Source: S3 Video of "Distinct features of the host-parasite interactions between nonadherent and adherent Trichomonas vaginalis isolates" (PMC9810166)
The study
The authors compare two isolates of the parasite Trichomonas vaginalis, T1 (nonadherent) and TH17 (adherent), in culture with human vaginal epithelial cells (hVECs, line VK2/E6E7). They study binding, shape, movement, and host galectins (sugar-binding proteins).

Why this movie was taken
It follows labelled galectin-3 in live parasites. TH17 trophozoites were pre-incubated with FITC-conjugated recombinant human galectin-3, then co-cultured with hVECs and filmed by real-time microscopy. Green should be the FITC-galectin-3. Blue is not explained for this movie; elsewhere the paper labels trophozoites with Hoechst 33342 (a DNA dye), so it may be that. Grey is transmitted light. There is one panel; nothing in it is labelled as parasite or host cell. No clock or scale bar is printed. The general methods give 1 frame per 30 s for real-time microscopy, but the interval here is not stated, nor whether this is one continuous recording. The logo at top left is from video-editing software.

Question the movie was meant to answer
Where is the galectin-3 signal on or in the parasite, and does its distribution change over time?

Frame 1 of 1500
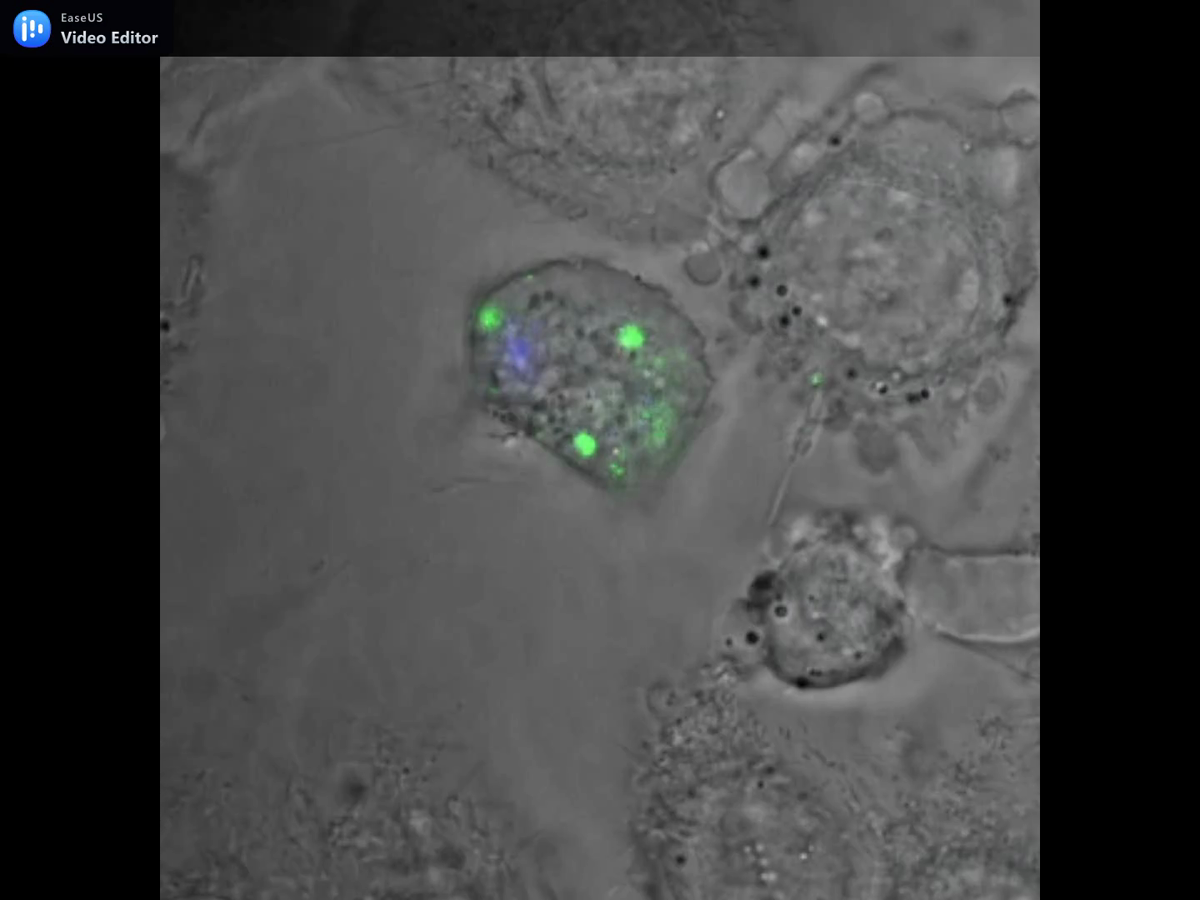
The labelled cell is most likely a TH17 trophozoite, a flagellated parasite that can turn amoeboid and spread when it adheres. The larger, flatter cells around it, some with visible nuclei, are probably vaginal epithelial cells. Galectin-3 is a host lectin that binds β-galactosides and can oligomerise to cross-link glycans. In other work it binds the galactose-rich lipoglycan coating *T. vaginalis*, so it could bridge parasite to epithelium. Because these parasites were preloaded with FITC-galectin-3, the movie can test whether the lectin stays on the surface, clusters, is taken up or passes to host cells.

At the start, the trophozoite is broad and granular with a thin, smooth margin, consistent with a spread, amoeboid state, and it lies close to the epithelium without clear broad contact. Its galectin-3 is already clustered: three large, bright foci and a patch of finer puncta toward the neighbouring host cell, with little continuous signal along the margin. That could mean endocytic vesicles or cross-linked surface patches; one optical view cannot separate them. The other label, probably Hoechst, marks a likely nucleus near the opposite edge. A tiny galectin-3 spot beside a host cell, at the end of a thin process, may be shed or transferred material. The rounded, blebbed cell nearby carries no evident galectin-3, and its identity is uncertain.

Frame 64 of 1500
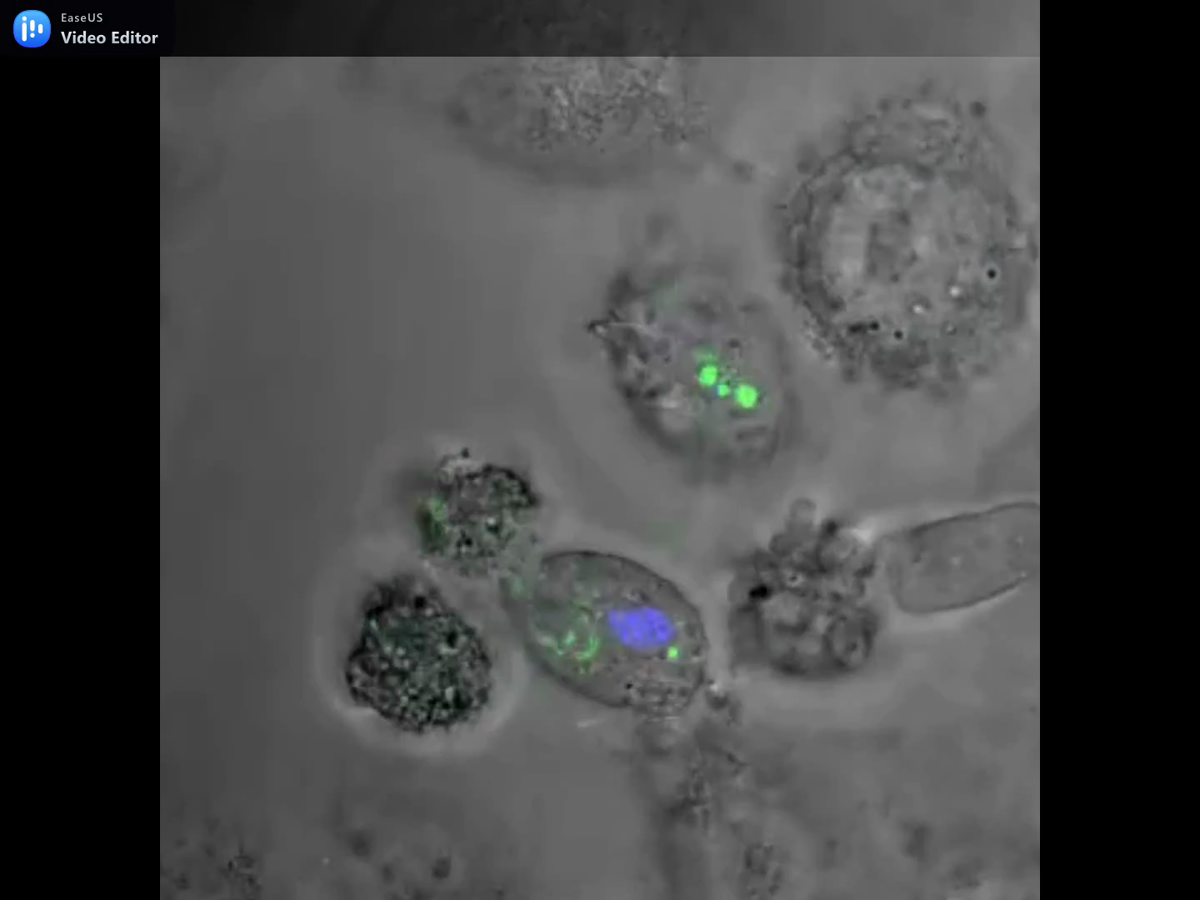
Galectin-3 is regrouping within the first trophozoite as it pivots and shifts toward the epithelial cell: its scattered foci now sit mostly as two large bodies with a smaller one between them, well inside the outline and away from the nuclear end. Mobile, merging-looking bodies favour endocytic vesicles over fixed surface patches, though a patch on the upper membrane could look similar. Fine filaments at the nuclear end, probably flagella, support its identity as a parasite.

A second, probable trophozoite has entered along with two dark, granular rounded cells, one pressed against it, so it either carried them or all three drifted in as a clump. Galectin-3 puncta first dotted their contact and the rounded cell's surface, then the parasite's interior; now curved strands suggest a vacuole rim. The lectin may be bridging the cells or being taken up there, but focus shifts also hide and reveal puncta, and the dark cells could be damaged host cells or labelled parasites.

The nearest epithelial cell first swells large round blebs, some apparently clear of its edge, then loses them and its thin processes and ends rounder with a fringe of small knobs. This is consistent with blebbing and retraction, although refocusing contributes. The tiny galectin-3 spot beside it holds its place at first, then disappears.

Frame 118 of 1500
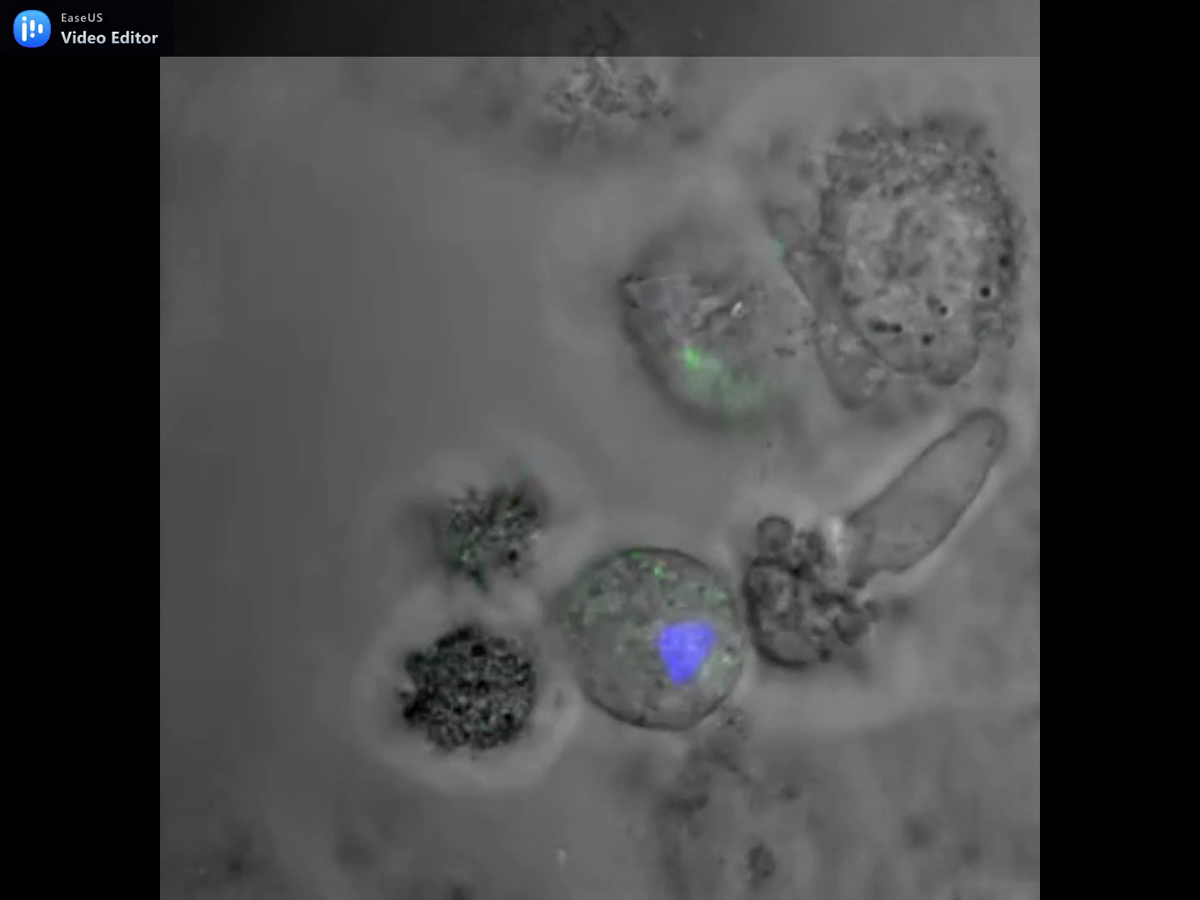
The second probable trophozoite is rounding up and redistributing its galectin-3. It changes from an oval tapering toward the dark cells to a nearly circular cell beside the blebbed cell, and its nucleus becomes wedge-shaped, consistent with cortical and cytoplasmic remodelling. The curved galectin-3 strands give way to scattered, shifting puncta, with only faint ones left, several near the margin. This weakens my vacuole-rim reading; small endocytic vesicles or mobile surface clusters fit better. Bright specks just outside its edge, then one free in the medium, could be shed lectin or drifting aggregates, but none is seen leaving the cell.

In the first trophozoite, the paired bodies fade into one focus and a haze. They have probably moved out of the focal plane, so this is not good evidence of release or breakdown.

The neighbouring epithelial cell now shows a smooth-edged lobe facing that parasite, with a faint galectin-3 spot at its edge, possibly an early contact. A smooth, unlabelled elongated body pivots while its base stays at the blebbed cell, suggesting a tether; with no visible organelles, it is more probably a large bleb than a cell.

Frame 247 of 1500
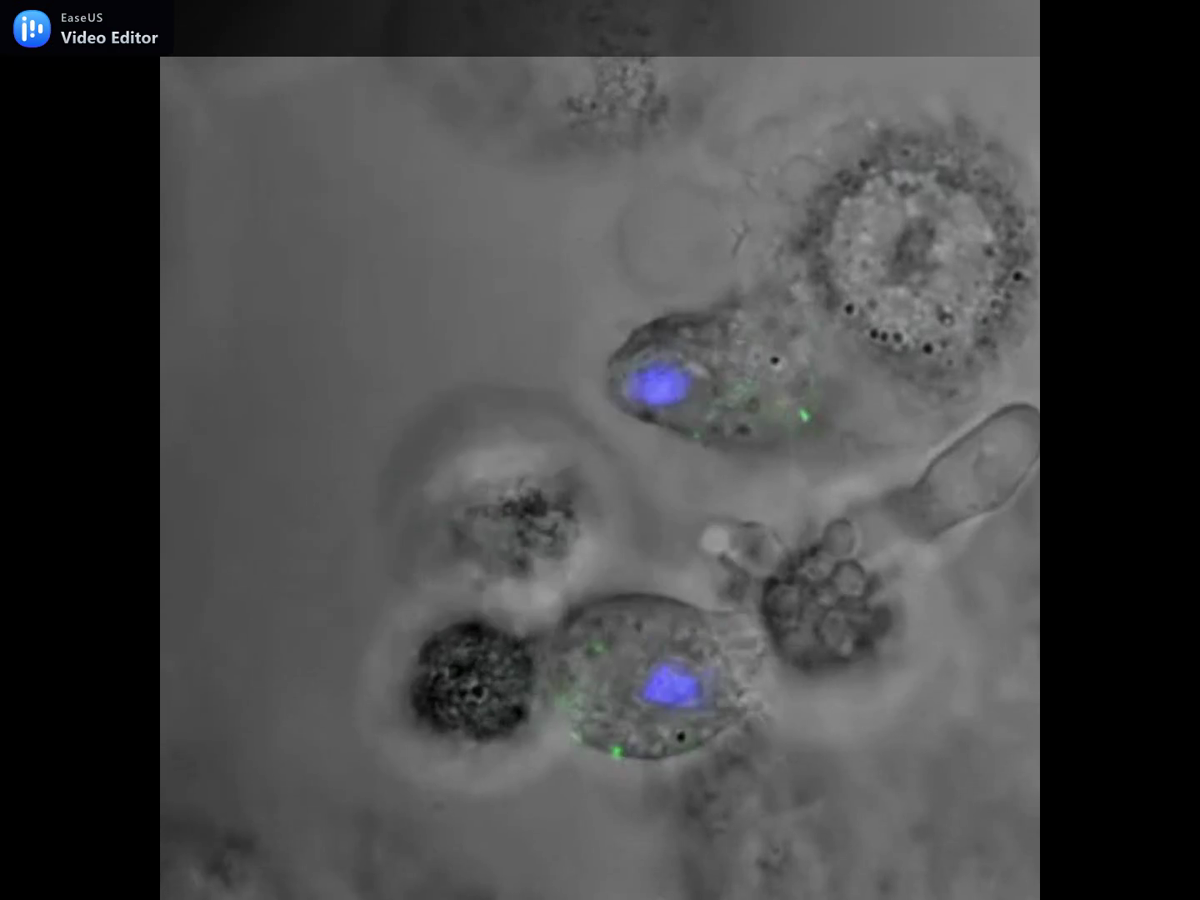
A third cell, probably another preloaded trophozoite, arrives. It enters from the far side of the field with nuclear label, shows flagella-like filaments and galectin-3 puncta around its nuclear end, passes the first trophozoite and stops against a dark cell, all within about 35 frames (166–199). Such a fast crossing fits flagellar swimming.

The first trophozoite keeps its galectin-3 polarised while its body remodels. The haze resolves into a cluster of small puncta, supporting focus loss rather than release. The parasite rounds and shifts against the epithelial cell, with flagella-like filaments at its free edge, then quickly tapers: its nucleus sharpens in the narrow end, pointing away from that cell, and the lectin lies in the broader half. In *T. vaginalis* the nucleus sits anteriorly, so galectin-3 is probably posterior, by rearward surface flow or vesicle trafficking. From about frame 229 a small, bright spot also stays at its margin.

The second trophozoite's puncta condense into fewer foci. It lengthens again, with a ruffled or flagellar fringe facing the blebbed cell and galectin-3 mostly on the opposite side.

The epithelial cell loses its lobe, rounds and extends pale blebs, consistent with stress. A galectin-3 spot shows briefly where the lobe met the first parasite (about 163), but it could belong to either, so transfer is not shown.

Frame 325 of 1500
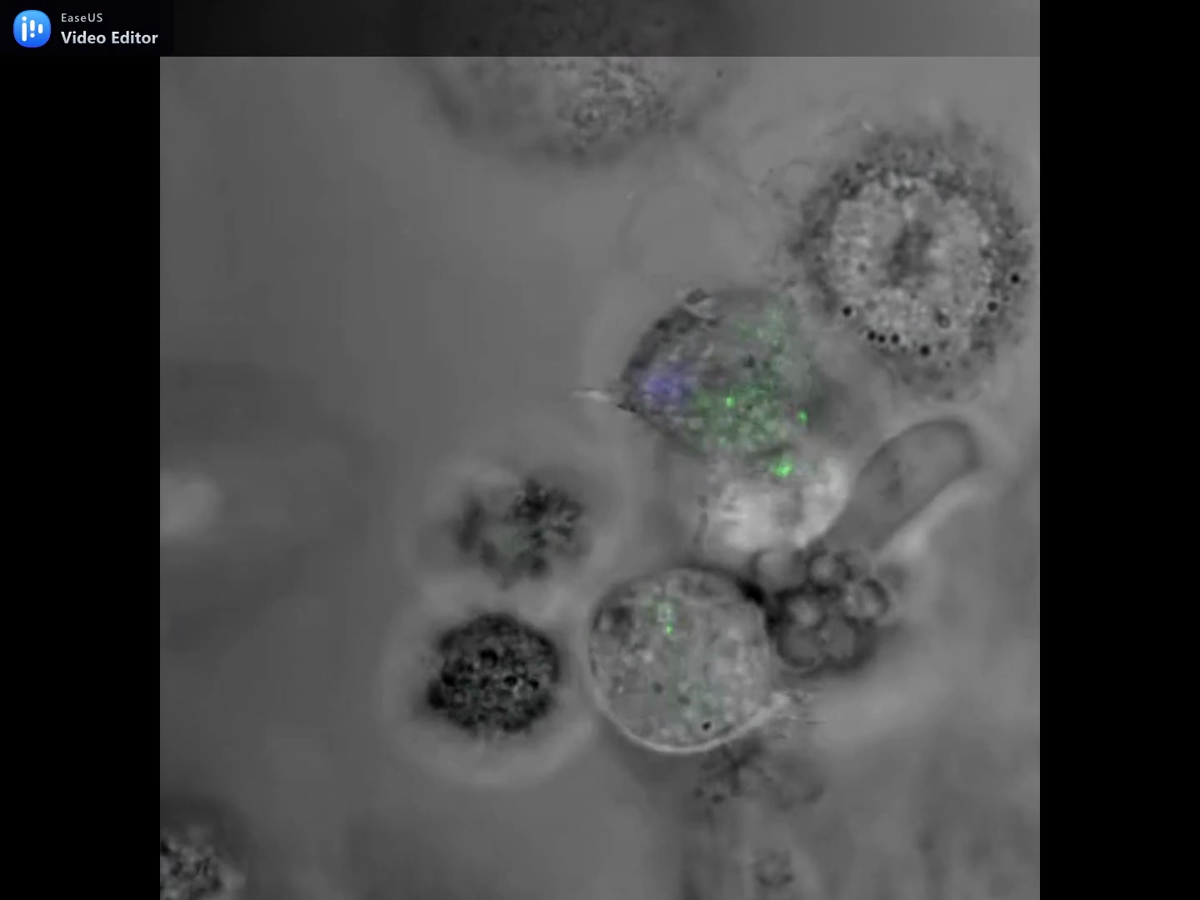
The third cell, probably another preloaded trophozoite, moves between the first two. It leaves the dark cell, rounds against the first parasite and then shifts toward the elongated body. Its galectin-3 puncta and nucleus come into view only intermittently, from soon after it leaves the dark cell, so they are its own rather than acquired from its neighbour. The galectin-3 spot at their border late on could belong to either cell.

The first trophozoite starts to rock: its nucleus flashes into view and out again about seven times while the epithelial cell beside it stays equally sharp and the second parasite's nucleus flashes at other times. The parasite itself is therefore turning, probably driven by its flagella while its rear is held, and this alternately shows and hides its lectin. Galectin-3 stays in the half away from the nucleus, as bright foci beside pale, round vacuole-like bodies and then as fine puncta, favouring endocytic cargo. Filaments, probably flagella, at the nuclear end strengthen the anterior–posterior reading.

The second trophozoite rounds up, and a gap now separates it from the dark cell, so that contact was reversible. Its galectin-3 gathers around a dark granule and later forms a small ring, which partly revives the vacuole-rim idea.

The blebbed cell's blebs enlarge, consistent with injury, but it carries no visible galectin-3.

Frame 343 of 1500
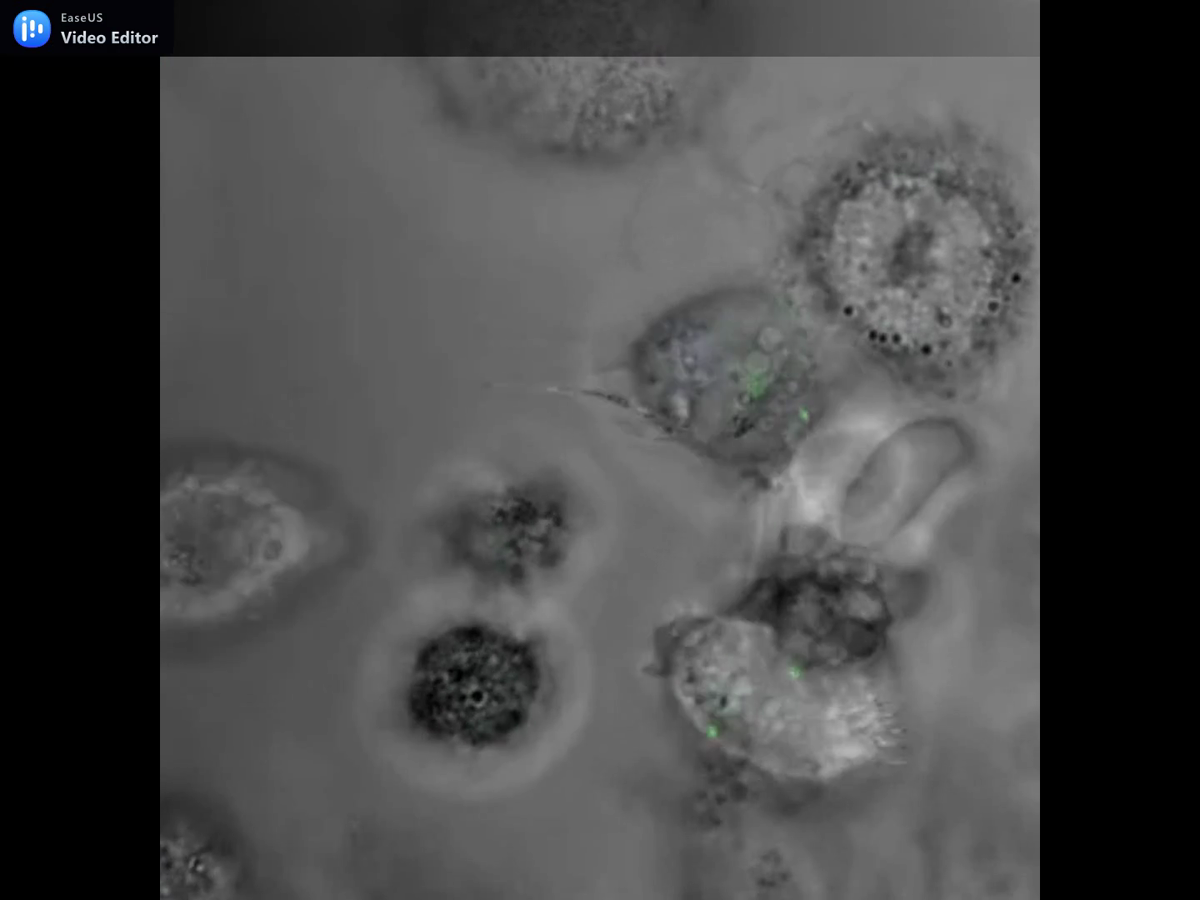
The second trophozoite abandons its rounded form and spreads around the blebbed cell. It flattens along that cell, then quickly becomes a curved body cupping it, with a fine fringe at the far end and a small dark projection at the other. This probably reflects actin-driven amoeboid remodelling, and could be adhesion or an attempt at engulfment. Its galectin-3 ring is lost as puncta shift and fade. The two that remain lie at the contact and the outer edge, too few to show that lectin drives the spreading.

The first trophozoite's galectin-3 stays largely opposite its nucleus, alternating between puncta and haze as the rocking parasite carries it through the focal plane. The spot at its margin holds still while the body and other puncta move, so it is probably attached to the substrate or another cell rather than carried as endocytic cargo.

The third cell's border spot disappears as it shifts. A newcomer briefly shows galectin-3, then nuclear label, so it is probably another preloaded parasite.

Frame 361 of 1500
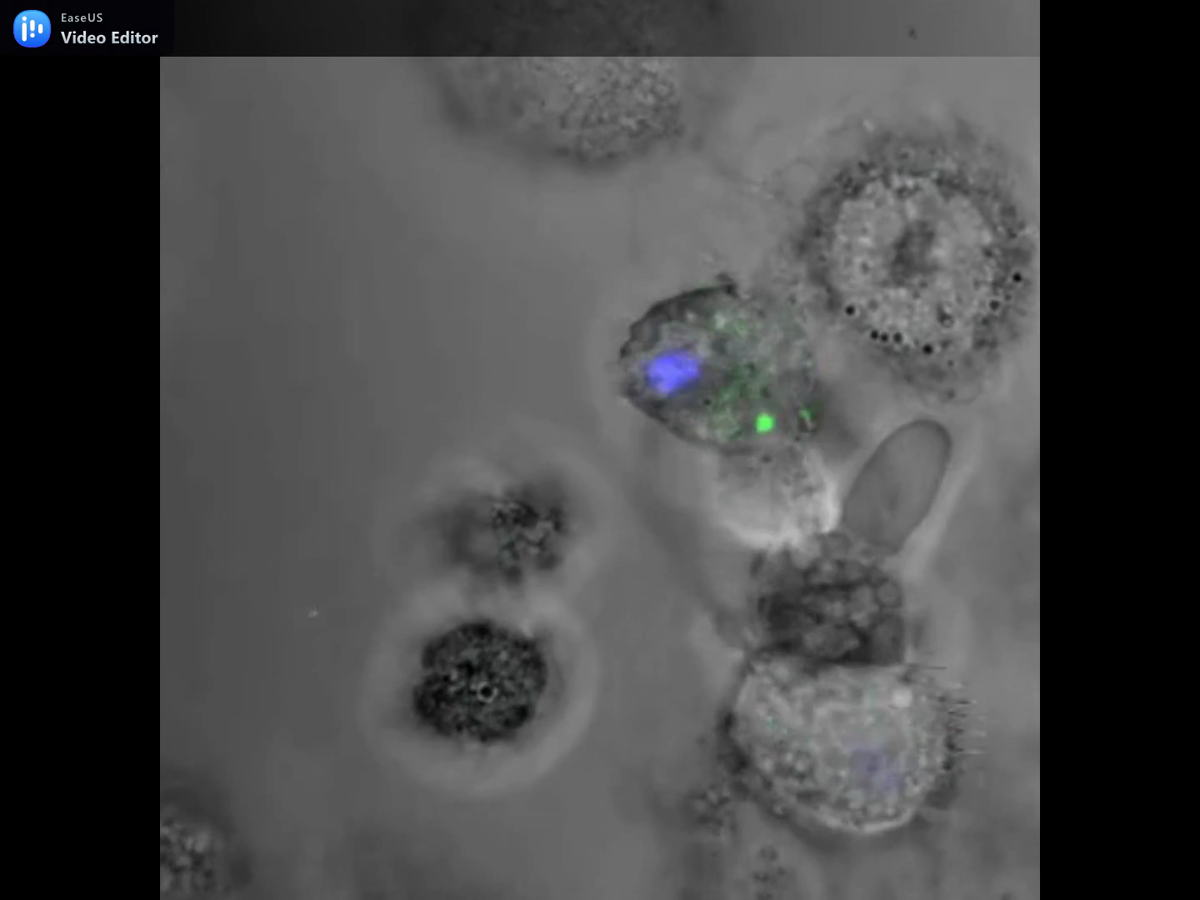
The second trophozoite keeps hold of the blebbed cell but does not engulf it. Its cupped body shortens and rounds, becomes a bean shape indented by that cell, then flattens broadly against it. This favours deformable adhesion over the engulfment I suggested. Its comb-like fringe returns on the side where nuclear label now appears, so it is more probably beating flagella, blurred into parallel lines by the scan, than membrane ruffles. Its few galectin-3 puncta shift and fade, without consistently marking the contact.

The first trophozoite extends a pointed, flagella-like tip, then retracts into a blunter shape as its nucleus comes sharply into focus. Galectin-3 stays in the opposite half as bright foci among fine puncta and vacuole-like bodies, so its polarity survives reshaping. The marginal spot barely moves, supporting attachment outside the mobile pool.

The third cell, rounded between them, shows a galectin-3 spot only briefly, so focus explains this better than transfer. The blebbed cell still has no clear galectin-3.

